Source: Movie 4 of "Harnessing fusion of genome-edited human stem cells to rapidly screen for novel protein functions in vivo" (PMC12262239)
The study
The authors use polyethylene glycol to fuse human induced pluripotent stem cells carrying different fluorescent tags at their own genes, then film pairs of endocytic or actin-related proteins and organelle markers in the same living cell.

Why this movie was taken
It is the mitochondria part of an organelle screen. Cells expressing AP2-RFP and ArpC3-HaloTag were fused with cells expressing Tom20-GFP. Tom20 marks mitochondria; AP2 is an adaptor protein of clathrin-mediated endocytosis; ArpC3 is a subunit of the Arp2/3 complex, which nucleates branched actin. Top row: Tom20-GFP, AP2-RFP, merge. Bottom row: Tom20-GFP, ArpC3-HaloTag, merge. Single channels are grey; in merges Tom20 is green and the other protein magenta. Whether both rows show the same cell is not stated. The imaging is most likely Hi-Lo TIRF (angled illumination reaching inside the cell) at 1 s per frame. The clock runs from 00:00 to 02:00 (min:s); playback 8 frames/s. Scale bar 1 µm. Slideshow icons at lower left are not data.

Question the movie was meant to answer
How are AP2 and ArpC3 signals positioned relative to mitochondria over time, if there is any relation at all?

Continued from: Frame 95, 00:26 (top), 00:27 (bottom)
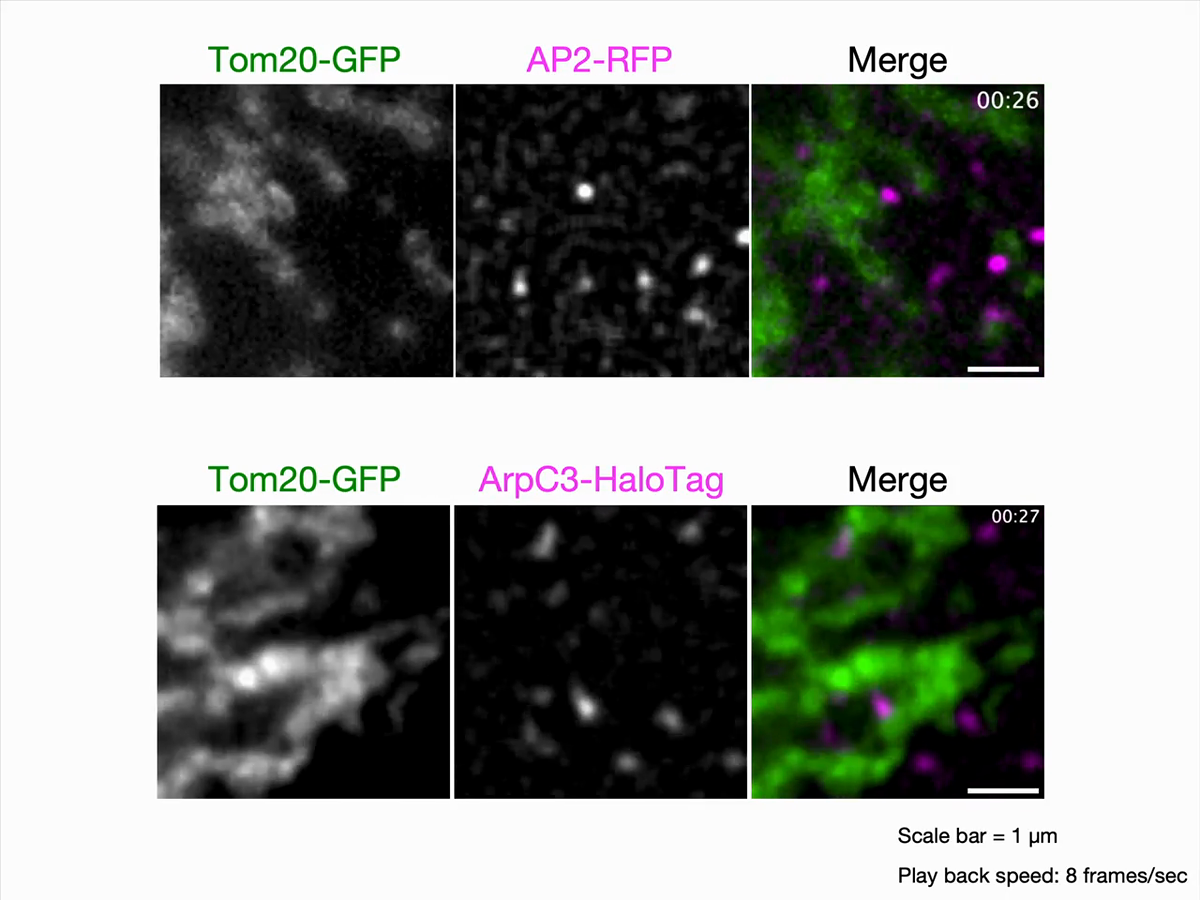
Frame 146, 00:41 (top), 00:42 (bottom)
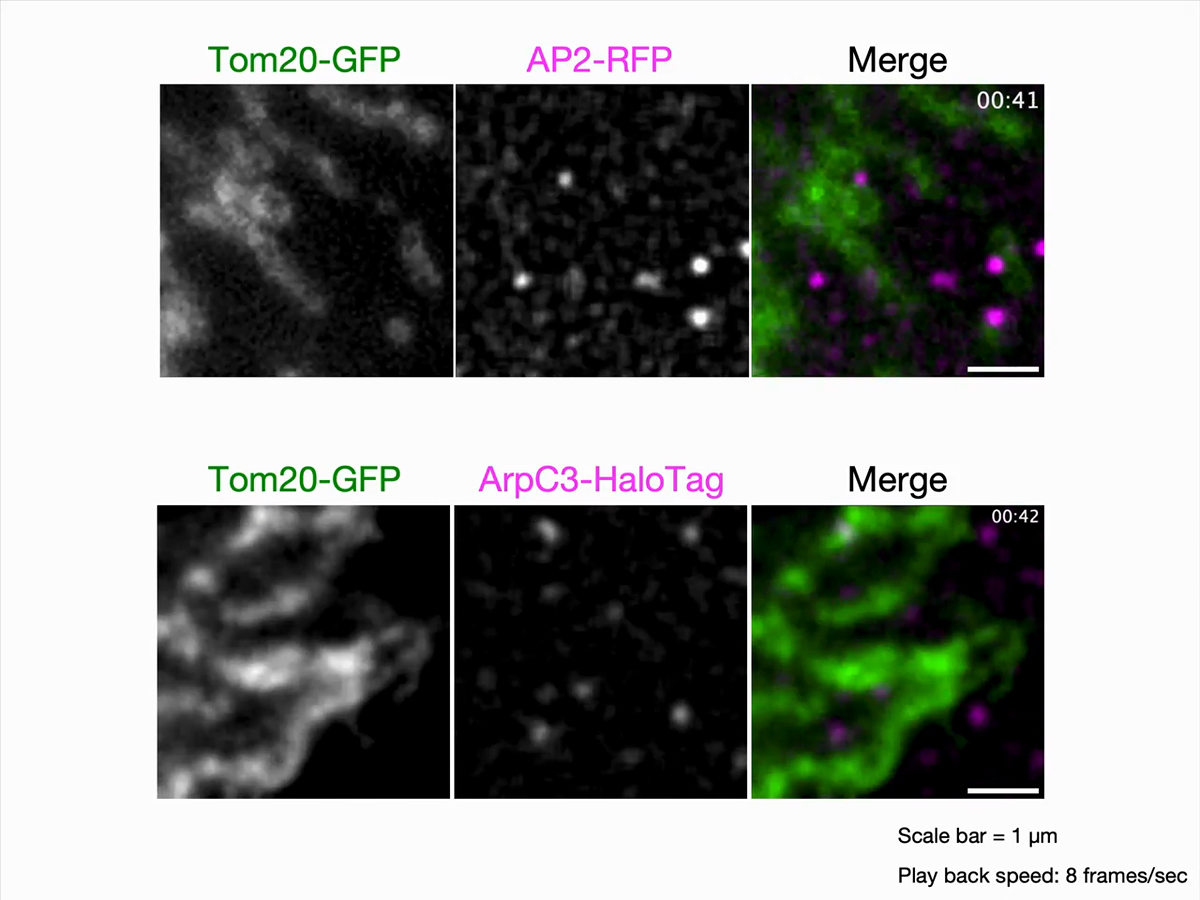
The long-lived Arp2/3 site in the mitochondrial gap is finally losing its ArpC3. It stays bright until about 00:34, then fades, fastest after 00:38, to a faint spot at 00:41 some 0.2 µm from where it stood. In other hiPSC work ArpC3 lasts about 25 s on average at clathrin sites (PMC12956820), so this one is comparatively persistent. The upper spot and two outside the network persist, which argues against bleaching alone and fits local turnover of branched actin, though movement out of the illuminated layer remains possible. Meanwhile the mitochondrial margin smooths into a continuous curved tubule and the gap widens; this overlaps the ArpC3 loss but does not show cause.

The AP2 site leaves the clump's edge. From 00:29 it steps outward, stands dimmer about 0.45 µm away in mitochondria-free cytoplasm at 00:30 and 00:31, brightens there at 00:32 and is last seen, still clear of the clump, at 00:35. The mitochondria beside it do not follow. A second later a punctum stands about 0.5 µm away, back at the clump's edge, and after a dim spell it strengthens there by 00:41. One mobile coat or two separate sites could explain this, but tethering to the clump does not fit the first move. The site beside the small round mitochondrial profile is stronger again at 00:40 and 00:41 than at the start of the interval, while that profile hardly changes.

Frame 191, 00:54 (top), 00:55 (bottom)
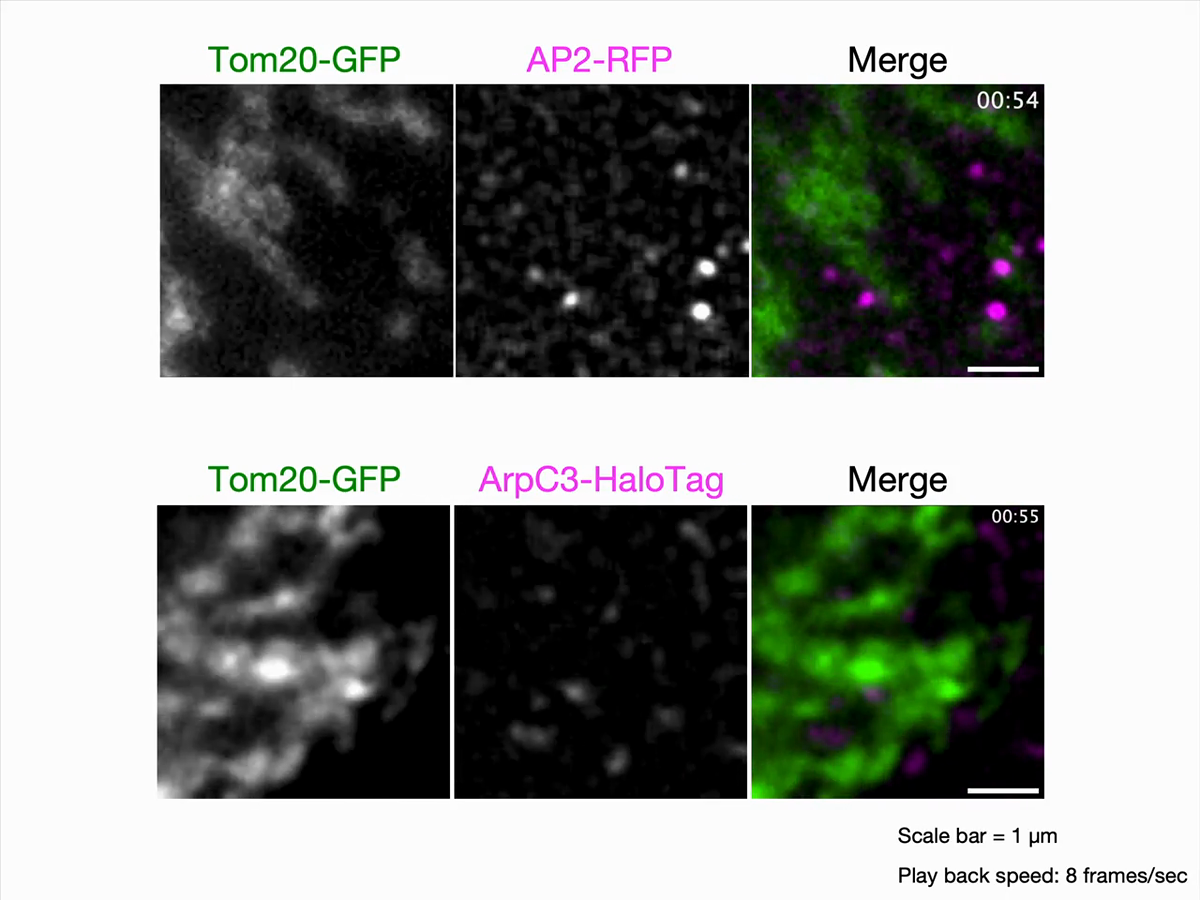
The cell is losing some AP2 sites and building others while two strong ones persist, as expected of endocytic coats at different ages. The punctum at the clump's edge peaks at 00:42 and 00:43 and then halves within a second. A second punctum joins it over the clump from about 00:45, and both fade from 00:49 although the clump stays, so that mitochondrion does not hold AP2 there. Near the clump's trailing tubule, AP2 signal passes between two positions about 0.6 µm apart: both are visible around 00:51, and the one closer to the tubule tip dominates by 00:54. Two separate coats fit better than one moving. The punctum beside the round mitochondrial profile stays bright as that profile's signal merely fluctuates, so no coupling is apparent.

Arp2/3 also redistributes. The upper spot over the network disperses, and the lower patch builds to a peak near 00:46 before falling back by 00:50. A spot outside the margin that was lost by 00:45 rebuilds by 00:53 at nearly the same place, while its neighbour there weakens, probably through local actin assembly and loss. Another outer site stretches into a streak. Overall dimming may include bleaching, but that cannot rebuild a spot. Meanwhile the smooth mitochondrial margin becomes ragged again, with no consistent match to these ArpC3 changes.

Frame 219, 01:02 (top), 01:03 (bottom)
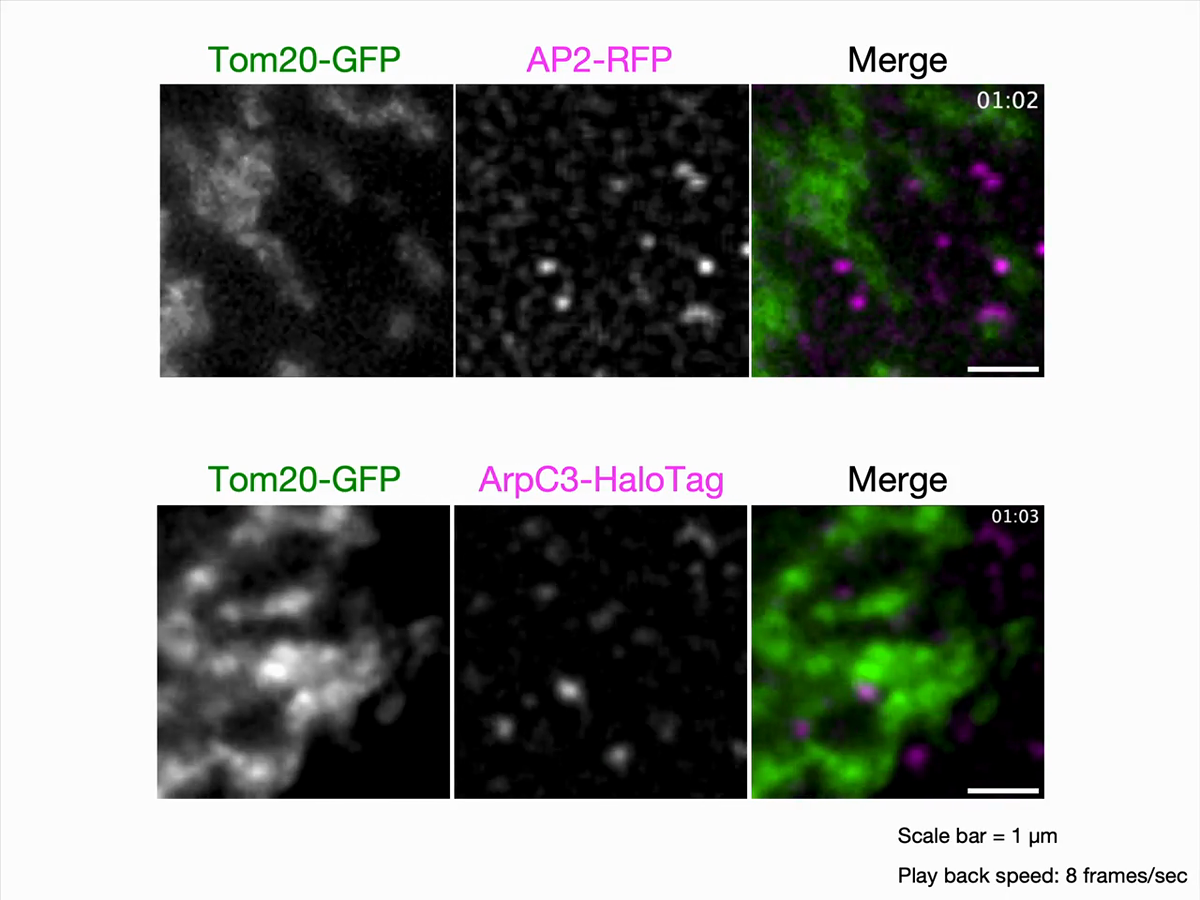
The cell is rebuilding an Arp2/3 site at the lower edge of the central mitochondrial mass while other actin sites stay weak. ArpC3 is faint there at 00:55, is clearly brighter by about 00:58 and is still strong at 01:03, moving less than 0.1 µm as the mitochondria broaden beside it and the gap below enlarges. Bleaching cannot cause this recovery; renewed branched-actin assembly is likely, although return to the illuminated layer is possible. The spot just outside the margin persists, while the lower patch fluctuates and ends compact.

AP2 sites again behave independently. The two near the clump's trailing tubule dim and recover separately and are both present at 01:02, strengthening the two-coat reading. The strong punctum beside the round mitochondrial profile stays compact to about 00:58, weakens, then becomes a short arc at 01:02. This may be coat remodelling or disassembly, but one frame cannot show AP2 wrapping the mitochondrion. Far from the clump, one punctum has become a close pair, perhaps through a second coat assembling nearby.

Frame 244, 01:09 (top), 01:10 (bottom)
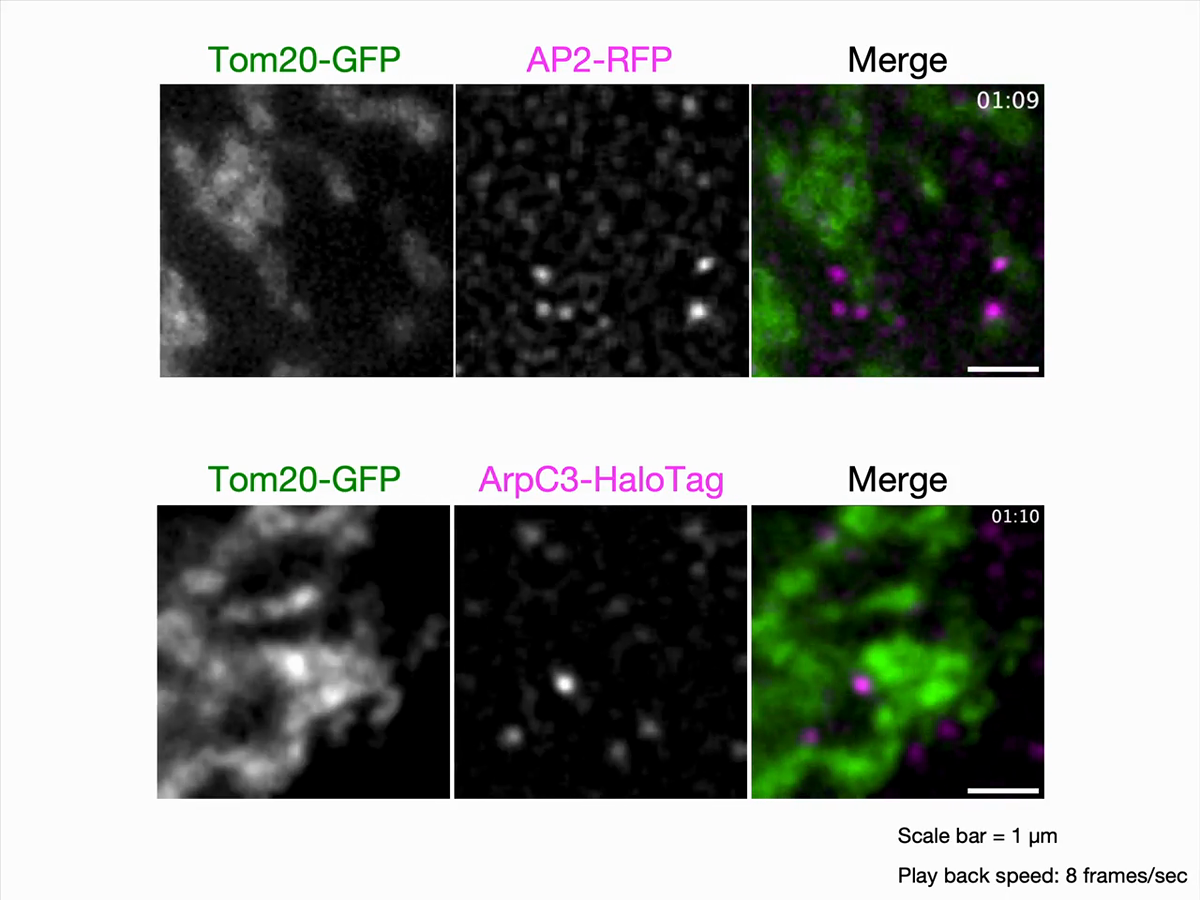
The rebuilt Arp2/3 site at the central mitochondrial mass is consolidating: ArpC3 tightens from an elongated spot into a bright, compact one by about 01:06 and stays so, shifting only about 0.1 µm while the adjoining mitochondria repeatedly change outline. Sustained branched-actin assembly at an anchored site is probable. Elsewhere the outer streak disperses, and the spot just outside the margin fades as another strengthens about 0.6 µm away by 01:10, so Arp2/3 is again being redistributed locally.

AP2 beside the round mitochondrial profile returns from its arc to a compact spot by about 01:04 and is strong at 01:09. The arc was therefore transient, which weakens both disassembly and wrapping as readings. The close pair far from the clump resolves by 01:05 into a single punctum that flickers but remains, at a place where AP2 has been seen since the start; this suggests a brief neighbour beside a persistent or repeatedly used site. Of the two sites near the trailing tubule, the upper dims and returns, while the lower is two weak puncta about 0.3 µm apart at 01:09, either a split or a neighbouring site.

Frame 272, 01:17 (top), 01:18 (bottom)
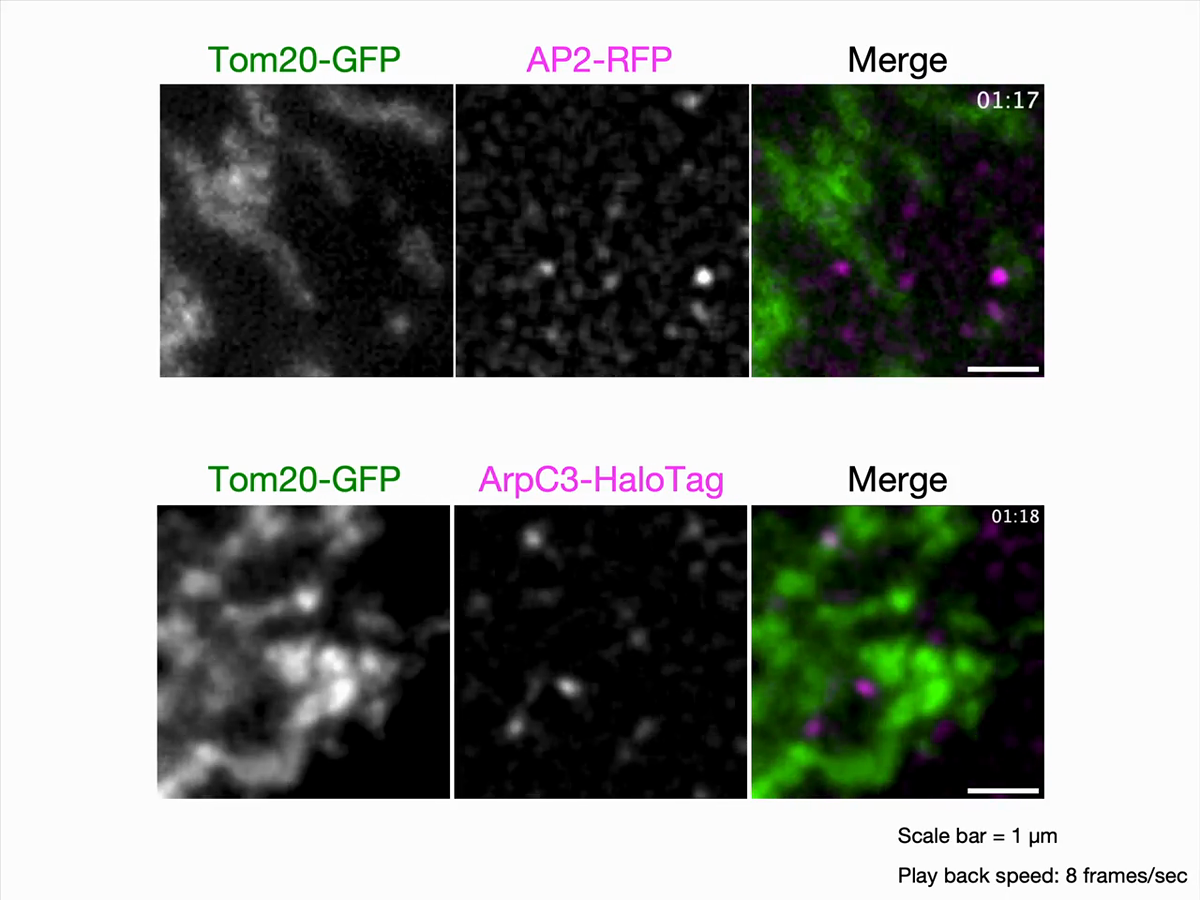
The central Arp2/3 site has passed its peak: ArpC3 stays bright and compact to about 01:12, then weakens and stretches slightly by 01:18, shifting less than 0.1 µm. The upper spot over the network strengthens meanwhile, so bleaching alone does not explain the decline; net loss of branched actin at one anchored site is likely, though a depth change is possible. Of the two weak sites outside the margin, one is lost and the other is fainter, so that apparent redistribution was brief. The neighbouring mitochondrial mass separates visually into lobes without carrying the central site along.

The AP2 punctum beside the round mitochondrial profile and the one about 0.5 µm away fluctuate independently, and both dim around 01:15 to 01:16. At 01:17 the second is much the brighter and the first is again a weak arc, but at 01:14 the balance was nearer equal, so this is flicker rather than a transfer. Another AP2 punctum, lying over the long mitochondrion at the far side of the field, is brightest at 01:14 and otherwise flickers in place; it shows that AP2 can stay projected on a mitochondrion for many seconds. The paired puncta near the trailing tubule are gone by 01:16, but their upper neighbour survives as the tubule becomes longer and continuous, again fitting independent coats.

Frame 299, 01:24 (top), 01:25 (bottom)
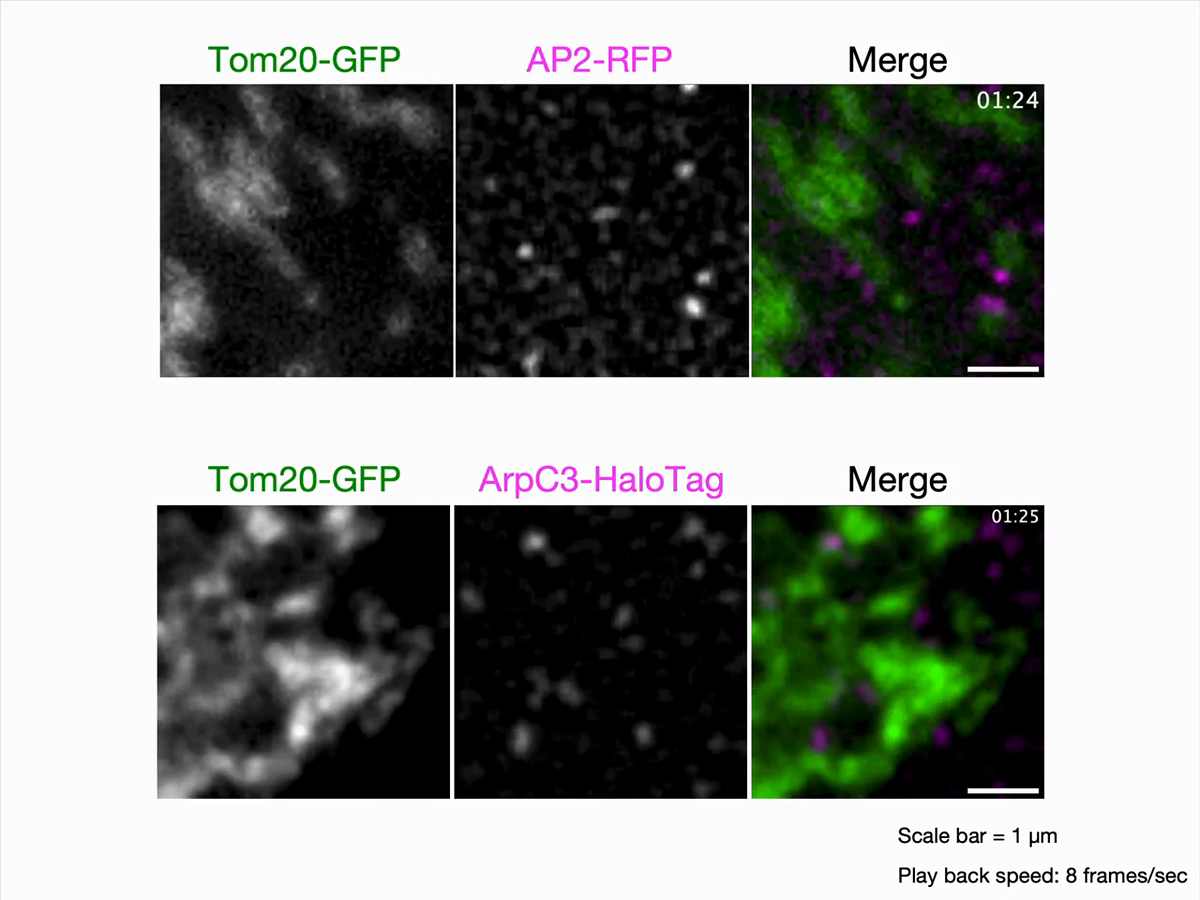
The central Arp2/3 site loses most of its ArpC3: it stays compact to about 01:19, weakens at 01:20 and 01:21, and by 01:22 is only faint patches at the same place, still there at 01:25. The rebuilt site therefore stayed clear for over twenty seconds and faded without being carried off. The upper spot brightens until about 01:24, and the weakened site outside the margin recovers from 01:21, so bleaching alone does not explain the loss. Branched-actin turnover is likely, though a depth change is possible. The mitochondrial lobes merge visually and their lower connecting tubule thins, leaving a bright knob by 01:24; this follows the ArpC3 loss, and fission is not shown.

The AP2 punctum that had lain over the long mitochondrion leaves it: it slides about 0.2 µm off the organelle between 01:20 and 01:23, bright, while the mitochondrion stays, so even that overlap of some twenty seconds did not bind the two. AP2 beside the round mitochondrial profile again returns from its arc to a compact spot by 01:19 and then vies in brightness with its neighbour, suggesting two persistent coats. The surviving site near the trailing tubule dims, recovers by 01:21 and is near background by 01:23. A punctum about 0.2 µm away then brightens in the last AP2 image, a second ahead of the merge, perhaps the same site returning.

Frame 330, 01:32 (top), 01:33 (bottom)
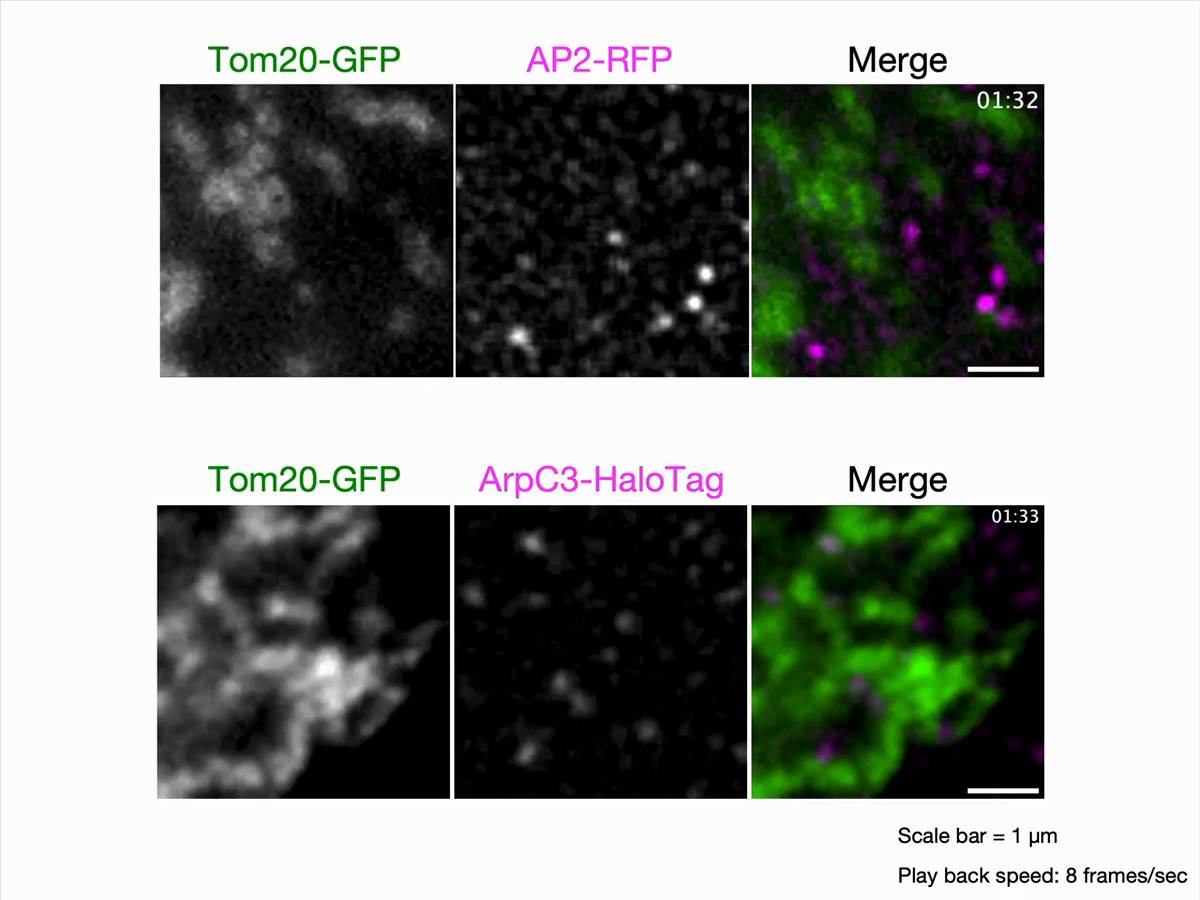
The cell is rebuilding a modest Arp2/3 site where the central one had faded. ArpC3 there is weak and patchy until about 01:29, then gathers from 01:31 into two adjoining spots at the edge of the mitochondrial mass. That decline was therefore not final; renewed branched-actin assembly is likely, though depth change remains possible. The upper and outer spots stay in place, while the lower patch fades around 01:31 and recovers. Meanwhile the bright mitochondrial knob becomes a continuous lower tubule by about 01:28, further weakening a fission reading.

The two AP2 sites beside the round mitochondrial profile dim and smear near 01:29, then stand bright at nearly their earlier positions at 01:32, again fitting two persistent coats. A third punctum appears beside them in the last AP2 image, too briefly to interpret. In mitochondria-free cytoplasm, a site that had flickered since about 01:25 brightens sharply at 01:32, probably recruiting AP2. The punctum near the former trailing-tubule site is clear at 01:26 and 01:30, faint between and weak again at 01:31, so this too is a flickering site rather than an artefact. The trailing tubule then shrinks to separate beads, possibly by tilting out of the layer.

